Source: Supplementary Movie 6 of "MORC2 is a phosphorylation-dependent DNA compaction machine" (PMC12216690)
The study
The authors purify full-length human MORC2 and mutant versions from insect cells and test, with structural, biochemical and single-molecule methods, how the protein acts on DNA and what ATP and phosphorylation do in it.

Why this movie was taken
It is one of a set of matching single-molecule recordings made with different MORC2 versions. This one uses S87A, a point mutant in the ATPase domain used as an ATP-hydrolysis-deficient version. There are no cells. A 48.5-kbp lambda DNA with biotin at both ends is tethered to a coated glass surface and stained with Sytox Orange (shown in grey; brightness reports the amount of DNA). The protein carries no fluorescent label. In the general protocol, 50 nM MORC2 is flowed into the channel; when it arrives relative to the clock is not stated. Single panel, one DNA molecule, 561-nm HILO illumination. The printed clock runs from 00:00 to 11:09, read here as min:s. Scale bar 1 µm.

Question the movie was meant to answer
Does the distribution of DNA signal along the tethered molecule change in the presence of the S87A mutant, and if so, when, where and how fast?

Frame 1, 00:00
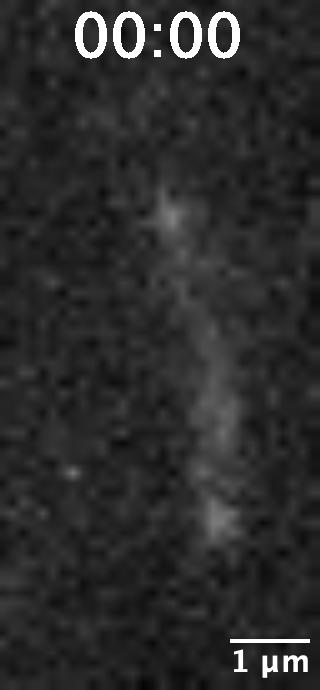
A single 48.5-kbp lambda DNA is held by its two biotinylated ends, and it is so slack that thermal motion, rather than tension, sets its shape. Its tethers lie roughly 4 µm apart, about a quarter of the roughly 16 µm contour length of such DNA. The middle is therefore free to fluctuate, and any protein that gathers DNA can draw in slack without working against much force.

MORC2 is a GHKL-type ATPase involved in gene silencing. In earlier work, ATP binding brings its N-terminal ATPase domains together as a dimer, and hydrolysis lets them separate; other regions of the protein contact DNA. The S87A mutant is used here to ask whether DNA can still be gathered when hydrolysis is impaired. Because the protein is unlabelled, its action can be read only through where Sytox Orange reports DNA.

At this moment the DNA looks extended and uncompacted: a faint, broad, bowed band joins the two ends, with no dominant focus between them. The ends are somewhat brighter, probably because tethering confines the DNA there, and the signal is uneven, stronger toward one end, as a fluctuating coil could produce by chance. Whether MORC2 is already present cannot be told, so this frame is a starting reference, not a proven protein-free state.

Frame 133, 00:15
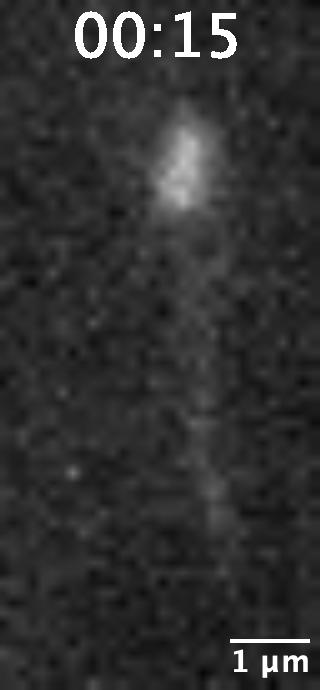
The slack of the DNA has been swept to one end, probably by buffer flow along the molecule rather than by compaction. Both tethers appear to hold: the far end stays in place, joined by a thin, faint strand, while the Sytox Orange signal has moved to the other end and now lies mostly beyond that anchor. Protein bridging DNA between two anchors has no obvious reason to push it outside them, whereas flow would carry a slack loop downstream past its tether and straighten the rest.

The shift came abruptly, between about 2 and 4 s, and the gathered DNA has not settled since. It was briefly tight at 4 s, loosened, stretched more than 1 µm past the anchor near 10 s, spread again, and is now an elongated, moderately dense mass. Such reversibility suggests a mobile coil, not a stable focus. The flow may be delivering S87A MORC2, and early, weak bridging cannot be excluded, but these frames do not yet show lasting compaction.

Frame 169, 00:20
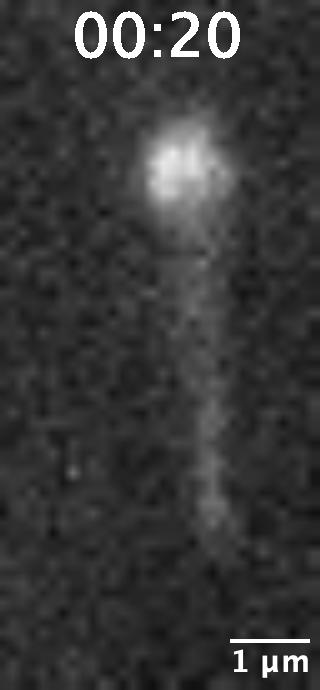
The gathered DNA is still a mobile slack loop rather than a fixed cluster: within this interval it opened fully and then folded up again. At 18 s it unfurled into a hairpin, one arm ending near the close anchor and the other turning back to run to the far tether. This supports the earlier reading of a flow-carried loop, and because the arms separated so cleanly, any S87A MORC2 bridges present were too few or too short-lived to hold them together.

By 19 s the loop had folded into a bright mass beside the anchor, rounder and more diffuse by 20 s. Its brightness does not measure compaction, because Sytox Orange rose everywhere at once: signal summed over the whole molecule was about 70% higher than at 17 s, the strand to the far tether at least doubled, and the surrounding solution brightened too. A change of solution carrying more dye, or stronger illumination, would explain this; folding alone cannot add signal to the extended strand. If it is a solution front, the protein may be arriving with it, but that is a guess. The test for gathering is whether the loop can still reopen.

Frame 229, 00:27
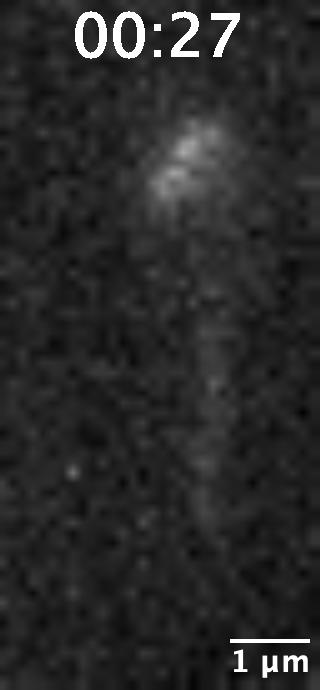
The DNA loop passes the test set at 20 s: it reopens, so the dense mass seen then was a transient fold rather than a cluster locked by S87A MORC2. The slack lengthened along the flow axis by 24 s, and at 25 s it spread into a hairpin with two separate arms, much as at 18 s. It had folded again by 26 s. Opening and closing within about a second fits a flexible loop driven by flow and thermal motion; any protein bridges present are still too sparse or short-lived to hold the arms together.

By 27 s the loop occupies a smaller, oblique patch with two weak maxima, and it is dimmer. The DNA as a whole has returned to about its brightness before the 19 s surge, and the surrounding solution has fallen with it, to slightly below its starting level. The dimming is therefore mainly the end of that surge, probably as the solution in the channel was exchanged, rather than bleaching or a loss of gathered DNA. The strand to the far tether remains extended, and lasting compaction is not yet evident.

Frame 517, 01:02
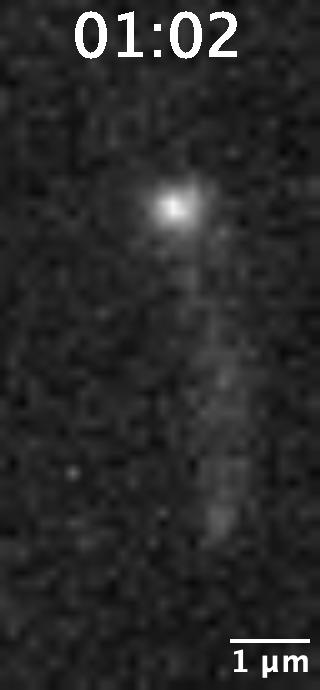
The flow that carried the slack has stopped, and the loop has come back between its tethers. Up to 58 s the DNA was still swept past the near anchor, with about half of its Sytox Orange signal beyond it: gathered at 33 to 38 s, opened into a hairpin at 44 s and elongated at 50 and 56 s. Between one sampled second and the next, at about 01:00, almost all of it returned inside the anchor, first as a loose, elongated stretch along the near half. DNA locked into a tight body by S87A MORC2 would have stayed together as the flow ceased.

At 01:02 that stretch has drawn up into a compact focus at the near anchor, about half a micrometre across and holding roughly a third of the signal. The rest spreads, broad and less straight, to the far tether. This could be early bridging. However, a focus almost as small and bright sat at the same place at 37 s and reopened, so a chance fold of recoiling slack, or one pointing along the viewing axis, fits equally well. The focus must persist to count as compaction.

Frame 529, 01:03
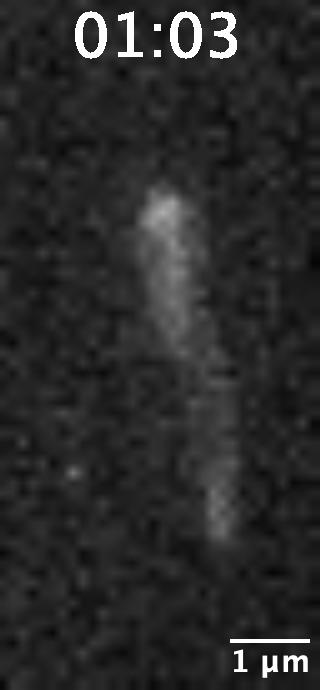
The focus at the near anchor fails the persistence test: within about a second the DNA has let go of it and spread along the near half again, much as it lay at 01:00 before the focus formed. The focus was therefore more probably a brief fold of slack recoiling after the flow stopped than DNA gathered by S87A MORC2.

Sytox Orange now reports a broad, dim band running from the near anchor to the far tether, and no DNA lies far beyond the anchor. About 70% of the signal is still in the near half, with a modest maximum at the anchor, so the slack delivered there by flow has not yet evened out, or a small cluster may remain. Any bridges present did not hold the bulk of the slack. With flow gone or very weak, later gathering should be easier to attribute to protein.

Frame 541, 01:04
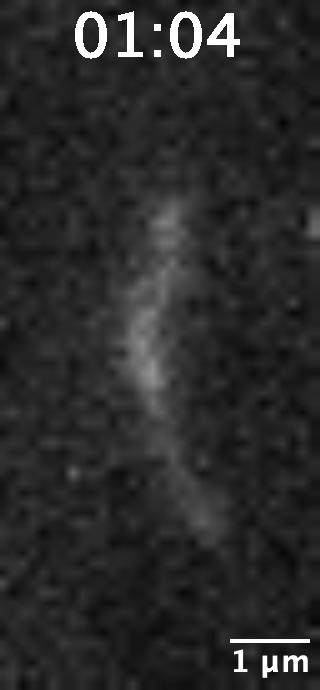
The DNA is now moving as a slack, thermally driven chain between its two tethers. Within about a second its middle has swung sideways by roughly half a micrometre, turning the band into a bow while both ends stay in place. Neither end is being swept past its anchor, which supports the view that flow has largely stopped.

The modest maximum at the near anchor has faded, and the densest Sytox Orange signal now lies about 1.5 to 2 µm along the molecule. This weakens the idea that a small cluster remained fixed at the anchor. The new dense stretch is elongated, about 1 µm long and only moderately bright, so it is probably slack redistributing or a chance overlap of the coil. A few S87A MORC2 bridges could also contribute, but to count as gathering, the patch would have to tighten and persist as one unit while the rest of the DNA fluctuates. Lasting compaction is still not evident.

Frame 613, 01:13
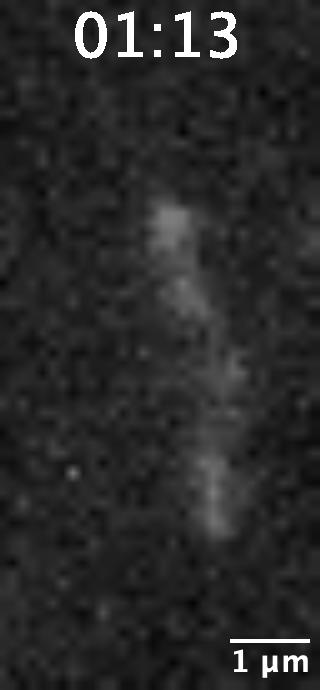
The DNA is still redistributing its slack as a free chain, and the dense stretch of 01:04 did not persist: by 01:06 that part of the molecule was among the dimmest. Its Sytox Orange signal then favoured the near anchor, evened out by 01:07, and shifted again. The middle has swung about 1 µm to the opposite side since 01:04, while both ends stay in place. These reversals within one or two seconds fit thermal motion with little flow, and argue against S87A MORC2 bridges holding the bulk of the slack.

The near anchor is where a maximum most often returns, elongated at 01:06 and 01:09 but smaller and rounder at 01:12 and 01:13. Tether confinement probably explains much of this, since an anchored end moves less and blurs less. A small protein-bridged cluster there remains possible, so the 01:04 note may have dismissed it too early. It has not visibly drawn in the remaining DNA, which still spans both tethers.

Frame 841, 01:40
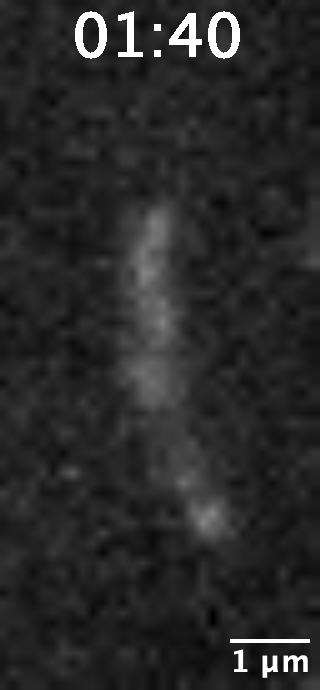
The DNA is still a slack, freely fluctuating chain nearly half a minute later, with no lasting sign of gathering by S87A MORC2. Its middle kept bowing to one side until 01:31, was broad and dim at 01:36, and by 01:40 had swung roughly 1 µm across to the other side, while both ends held their places. DNA bridged into a shortened, tighter structure should lose this freedom.

The possible cluster at the near anchor has weakened as an idea. Its maximum was compact at 01:22, drawn out over more than 1 µm at 01:31, small at 01:36 and no longer distinct at 01:40. The far anchor now shows a similar small maximum in most frames, so tether confinement probably explains both ends. At 01:40 Sytox Orange favours the near half, including a diffuse patch about 2 µm along, but this is new and resembles earlier transient slack. Sparse, short-lived bridges remain possible, as does protein not yet having arrived.

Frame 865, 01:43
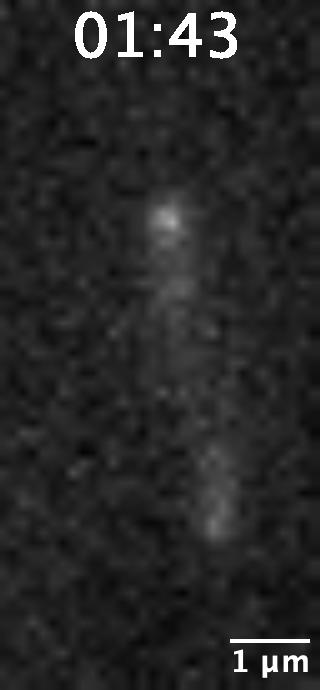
The DNA's middle has loosened and dimmed while a compact focus has returned at the near anchor, but this does not yet amount to gathering by S87A MORC2. By 01:42 the diffuse patch about 2 µm along had dispersed into a broader haze, and a focus under half a micrometre across had appeared at the anchor. A second later the focus was still there, while the central stretch had almost sunk into the background.

If the anchor had reeled in the missing DNA, the focus should have brightened as the middle faded. Instead it stayed similar or slightly dimmer from 01:42 to 01:43, so the slack is more probably blurring through fast motion or leaving the illuminated layer. The far end also carries a loose, roughly 1 µm stretch of signal, so DNA is not collecting at one site.

The 01:40 note discounted a near-anchor cluster too firmly: its return keeps a small bridged cluster possible, although tether confinement explains it equally well.

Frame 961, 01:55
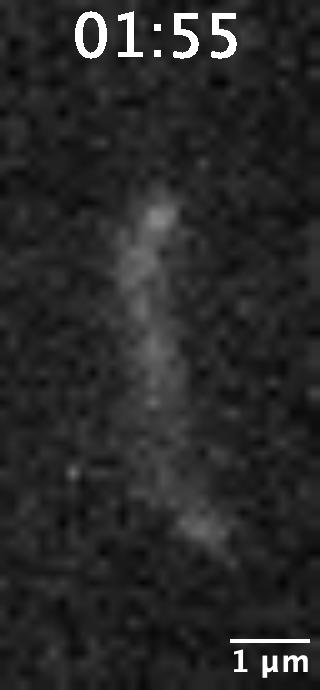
The DNA is still trading slack between its two ends, and no site keeps it. The near-anchor focus of 01:43 had dimmed and loosened by 01:45, while the far anchor became the brighter end and peaked as a compact, round focus at 01:48. That focus then faded within one to three seconds, as the near end broadened again. By 01:55 Sytox Orange is spread along most of the molecule: both end maxima are modest, the middle is visible again, and the chain bows sideways just beyond each tether.

The return of signal to the middle means that the DNA missing at 01:43 had not been locked away at an anchor; it had probably blurred or left the illuminated layer. Because either end can brighten and then let go, tether confinement plus passing coils now explains the near-anchor focus better than the bridged cluster the 01:43 note kept open. Brief S87A MORC2 bridges remain possible, but lasting compaction is not evident.

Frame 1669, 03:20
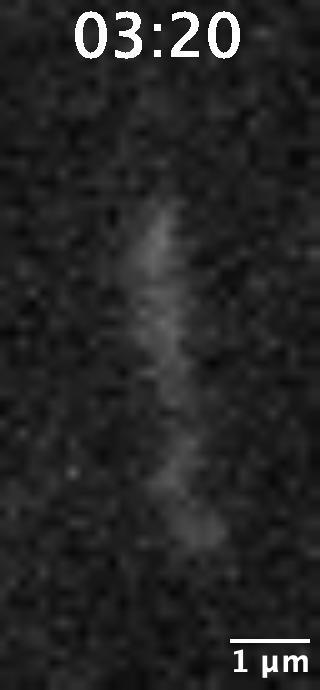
The DNA remains a slack, mobile chain for another minute and a half, and every dense spot it forms is gone at the next sampled moment. At 02:09 it had a bright focus at one anchor and a second, smaller one about 1.4 µm in from the opposite anchor. Tether confinement cannot explain that internal focus, so it was either a passing coil or a short-lived S87A MORC2 bridge. By 02:24 it was gone, and that stretch had swung sideways.

The anchors also kept trading signal: the first was brightest again at 02:37, and the opposite one carried a compact focus at 03:06 while the middle nearly vanished. By 03:20 Sytox Orange is back along most of the molecule with no distinct focus, so that DNA had not been locked at an anchor. The ends are still about 4 µm apart.

Gaps of about 14 s could hide brief bridging, and it is still unknown whether protein is present. Stable, accumulating compaction is not evident.

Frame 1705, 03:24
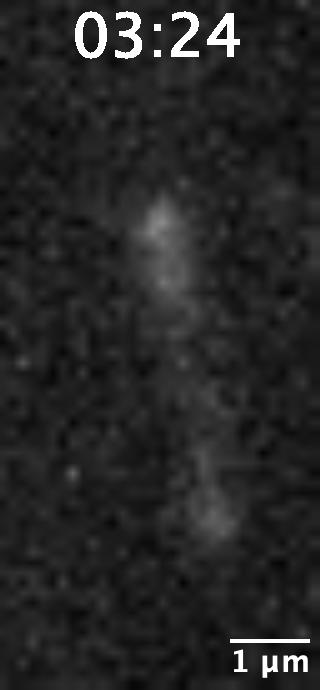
The DNA still behaves as a free, slack chain, and it redistributes its signal within seconds rather than accumulating it. Between 03:20 and 03:21 the half that includes the hooked end swung about 1 µm sideways while both anchors held, then came most of the way back by 03:24. DNA cross-linked into a shortened structure by S87A MORC2 should not bow out this freely.

Sytox Orange first favoured the hooked end, as a dense stretch about 1 µm long at 03:22, but two seconds later that stretch had thinned to a modest maximum and a similar one lay beside the opposite anchor. Both are elongated, as expected of passing slack near a tether, and the middle dimmed, probably by motion blur or leaving the illuminated layer.

The 03:20 note was too sweeping in saying every dense spot vanishes: the opposite anchor keeps a maximum from 03:21 to 03:24, but its changing length favours tether confinement over a bridged cluster.

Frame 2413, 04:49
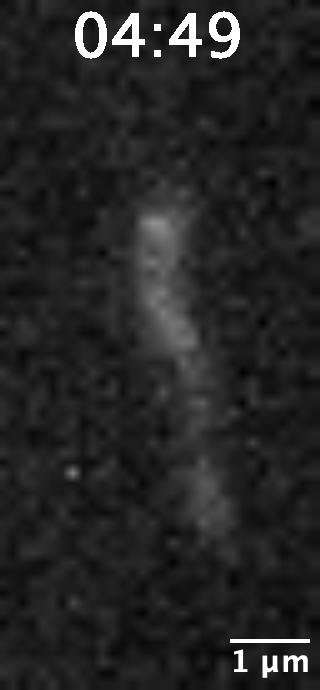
The DNA still shuttles slack along its length, and it continues to leave somewhat more in the half that was brighter at 03:24. This mild preference is not new: that half, nearer the anchor past which the flow carried the slack, has held on average nearly 60% of the Sytox Orange signal since the flow stopped. A dense stretch there was about 1.5 µm long at 03:38, nearly dispersed at 03:52 and hooked again at 04:07. At 04:21 signal ran through the middle, with an internal maximum over 1 µm from that end, which was gone about a second later.

At 04:49 the same half holds a narrow, continuous stretch of about 1.7 µm, while a thinner strand reaches the other anchor. Loose bridging by S87A MORC2 could hold such a fold, but a chance overlap of slack fits equally well, because the chain forgets its arrangement within about a second. The average preference could come from weak residual flow, uneven staining or illumination, or sparse bridging, which this recording cannot separate. The recovered brightness means bleaching alone cannot explain the dim moments. The DNA still spans about 4 µm between its fixed ends, with no stable focus.

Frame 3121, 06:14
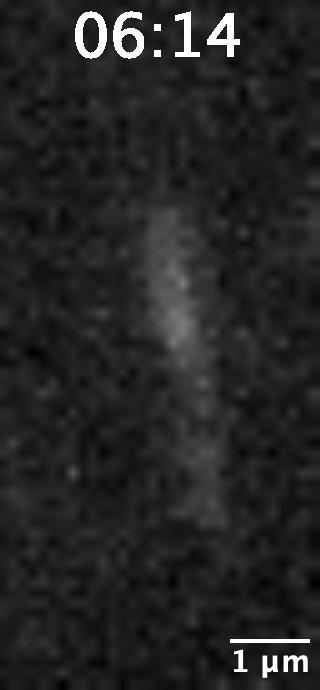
The DNA still moves as a slack chain, and the dense fold of 04:49 was not locked by S87A MORC2. By 05:03 that half had spread and bowed sideways. At 05:18 the opposite anchor carried the densest stretch, over 1 µm long, but this lasted only about a second and tipped the balance only slightly, to nearly 60% of the Sytox Orange signal. At 05:32 a shorter maximum sat at the first anchor, and it had dispersed by 05:45. Averaged over this interval the first half still holds nearly 60%, so its mild preference continues beneath fast fluctuations.

One feature deserves watching: an internal maximum about 1.3 to 1.5 µm from that end appears at both 06:00 and 06:14, too far in for tether confinement alone. It was not held between those moments: the brightest spot jumped to either anchor and back within a second or two. The region from 1 to 2 µm in is nevertheless the brightest in about a third of samples. Brief bridging that repeatedly forms and lets go could do this, but so could recurring coils combined with uneven staining or illumination. The DNA still spans about 4 µm, with no stable compaction evident.

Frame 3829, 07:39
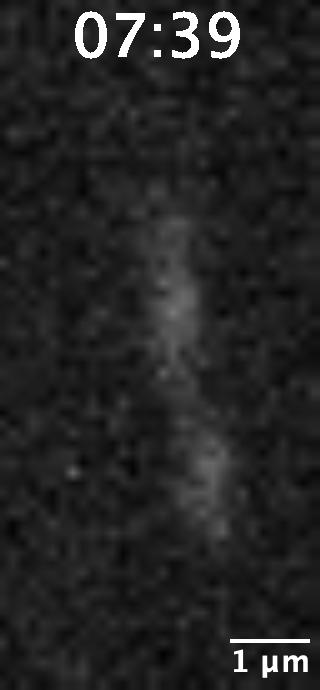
The DNA keeps exchanging slack along its length, and the internal maximum flagged at 06:14 did not behave like a site held by S87A MORC2. By 06:28 it lay nearer the middle, roughly 2 µm from the favoured anchor. By 06:43 the denser Sytox Orange signal was in the opposite half, and by 06:56 the favoured half kept only a short maximum close to its anchor, while the middle thinned and bowed sideways.

Signal returned to that half by 07:10, and a dense stretch over 1 µm long was prominent at 07:25. At 07:39 it is dimmer, centred a little over 1 µm in, and a second diffuse stretch lies toward the other anchor. A fixed cluster should not vanish and re-form, so recurring coils are more likely, although brief bridging at this site remains possible. The ends are still about 4 µm apart, and no gathered DNA is accumulating.

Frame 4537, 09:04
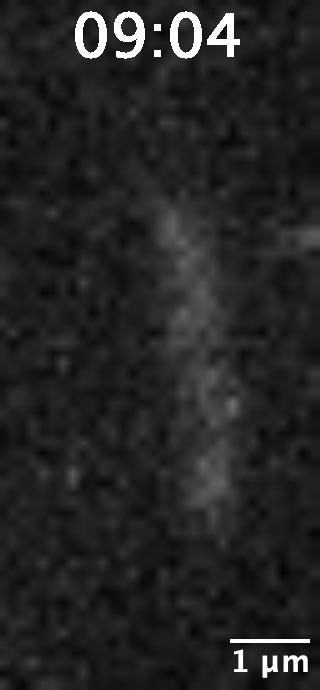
The DNA is still a free, slack chain, and S87A MORC2 has not visibly locked any part of it. The favoured half held a continuous stretch over 2 µm long at 07:54, separated by a faint gap from a short maximum at the other anchor. By 08:07 the middle had swung sideways by about 0.6 µm and the chain was nearly straight, with Sytox Orange densest near the favoured anchor; by 08:36 the signal was broad and fairly even.

At 08:50 the chain bent sharply, with its densest patch at the bend, roughly 1.6 µm from the favoured anchor. A protein bridge could make such a bend, but by 09:04 the bend had straightened and the patch had dispersed, so overlapping slack is more likely. The DNA is now dim and spread along its length. Bleaching may contribute, but blur or leaving the illuminated layer fits the brighter moment at 08:50 better. Its ends remain about 4 µm apart, without progressive compaction.

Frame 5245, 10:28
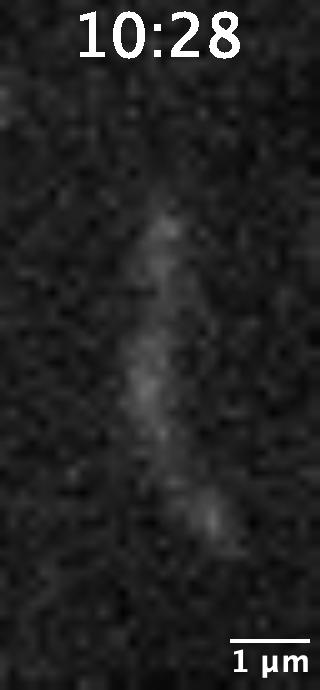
The DNA is still a free, slack chain after another minute and a half, with no lasting gathering by S87A MORC2. It bent about 1 µm from one anchor at 09:18, was nearly straight at 09:32 and bent there again at 09:46. A protein-held kink should not open in between, so this probably reflects recurring coils.

The best candidate was a small focus at 10:01, about 1.4 µm from the other anchor and too far in for tether confinement. By 10:15 that stretch was diffuse, and by 10:28 it had dimmed while the middle bowed about 0.6 µm sideways, carrying a soft maximum roughly midway along. Brief bridging or a passing fold could explain the focus, but it did not draw in more DNA.

The ends remain about 4 µm apart. If the protein is present, this fits a need for ATP hydrolysis in stable compaction, but weak binding or low occupancy by the mutant would look the same.

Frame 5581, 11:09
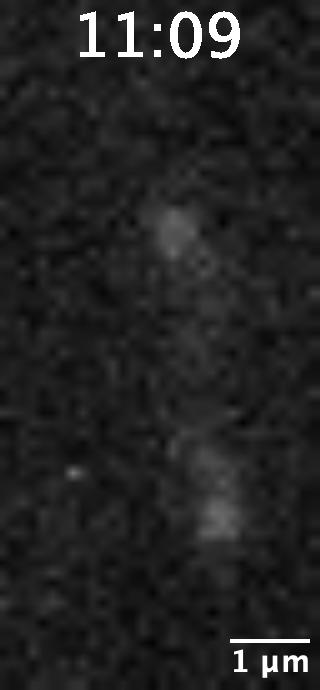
The DNA ends the recording as it began: a slack, mobile chain that S87A MORC2 has not stably compacted. The mid-chain maximum of 10:28 gave way by 10:36 to a denser patch about 1.5 µm from one anchor, but by 10:43 that patch was gone and the middle had bowed to the opposite side. Sytox Orange then favoured that anchor's half, as a stretch about 1 µm long at 10:56, before shifting to the other half by 11:02.

At 11:09 both ends carry short maxima and the middle has nearly vanished. A break could leave a coil at each anchor, but a faint haze still links them, and the middle recovered from a similar dimming between 10:56 and 11:02. Fast motion or leaving the illuminated layer, with tether confinement at the ends, is more likely.

Overall, signal is redistributed within a second or so, first by probable flow and then thermally, without accumulating. In the matching wild-type recording, by contrast, the flow-gathered DNA stays together as a compact body when it comes back between the tethers. The contrast supports a defect in S87A, compatible with a need for hydrolysis, but without proof that the mutant is bound here it cannot separate failed hydrolysis from failed or sparse binding.

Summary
A 48.5-kbp lambda DNA held by both ends about 4 µm apart, far below its roughly 16 µm contour length, has ample slack that a bridging protein could gather. In earlier work MORC2 dimerises through its ATPase domains when ATP binds and separates on hydrolysis [PMC5811534]; S87A tests whether gathering survives without normal hydrolysis.

At 00:00 Sytox Orange shows DNA spread between the anchors. From about 2–4 s to 58 s, probable buffer flow swept the slack past one anchor, where it folded and reopened as a hairpin (18, 25 and 44 s). Around 18–21 s the whole molecule and the surrounding solution brightened together, probably a change of solution rather than compaction. At about 01:00 the slack returned between the anchors; a compact focus at 01:02 was gone by 01:03.

From then until 11:09 the DNA bowed, dimmed and traded slack between its halves, probably by thermal motion. Foci at the anchors (01:43, 01:48) and within the molecule (02:09, 10:01) did not last or accumulate DNA. At 11:09 both ends carry short maxima, with little visible between them.

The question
Yes, the DNA distribution changes, but reversibly. Slack shifts to one end within seconds at 2–4 s, returns at about 01:00 within roughly a second, and then rearranges so fast that its distribution shows almost no memory after 1.2 s. No stable, growing cluster appears: after 01:06 the densest spot never holds more than about 30% of the signal, and the ends stay about 4 µm apart.

The matching recordings show what compaction would look like. With wild-type MORC2, DNA gathered during flow stays together once it comes back between the tethers at about 34 s, and its peak then barely moves (standard deviation about 0.1 µm, against 1.3 µm here). The recording named MORC2PD keeps several fixed foci from about 12 s. The 1–603 fragment behaves like S87A: anchor foci appear only during flow and the chain then spreads out again. The N39A recording shows a reopening loop but ends while flow still appears to be on, so it does not test relaxation.

The movie therefore answers clearly for lasting, large-scale compaction of this molecule: none is visible. It answers only partly for the mutant, because protein arrival and binding are unseen, bridges lasting less than about a second could be missed, and single molecules cannot show that hydrolysis, rather than binding or dimerisation, is what fails.

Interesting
1. The flow-stretched loop reopened after folding (18, 25 and 44 s) and let go when flow stopped (01:00). If S87A was already present, its bridges were too few or weak to hold the DNA together, unlike wild type. The release is clear; the protein's presence is not. Labelled S87A, with flow pulses before and after a known arrival time, would test this.

2. Internal maxima recurred about 1.3–1.7 µm from the same anchor, the one past which flow had carried the slack (02:09, 04:21, 06:14, 08:50, 10:01, 10:36). After 01:06 the brightest spot lay 1–2 µm from that anchor in about 30% of samples, against about 5% for the mirror region. They could mark transient bridging at a preferred stretch, but each was brief, and the 1–603 chain also has an uneven average profile, so recurring coils with uneven staining, illumination or weak residual flow are at least as likely. Protein-free DNA recorded equally fast, then labelled protein on DNA of known orientation, would separate these.

3. The middle repeatedly nearly vanished and recovered (01:43 to 01:55, 10:56 to 11:02), while total signal fell only about 10% after the flow stopped, so bleaching cannot explain it. Fast motion or leaving the illuminated layer is moderately likely; bound protein altering chain mobility is speculative. Shorter exposures, deeper illumination and a protein-free control would separate these.

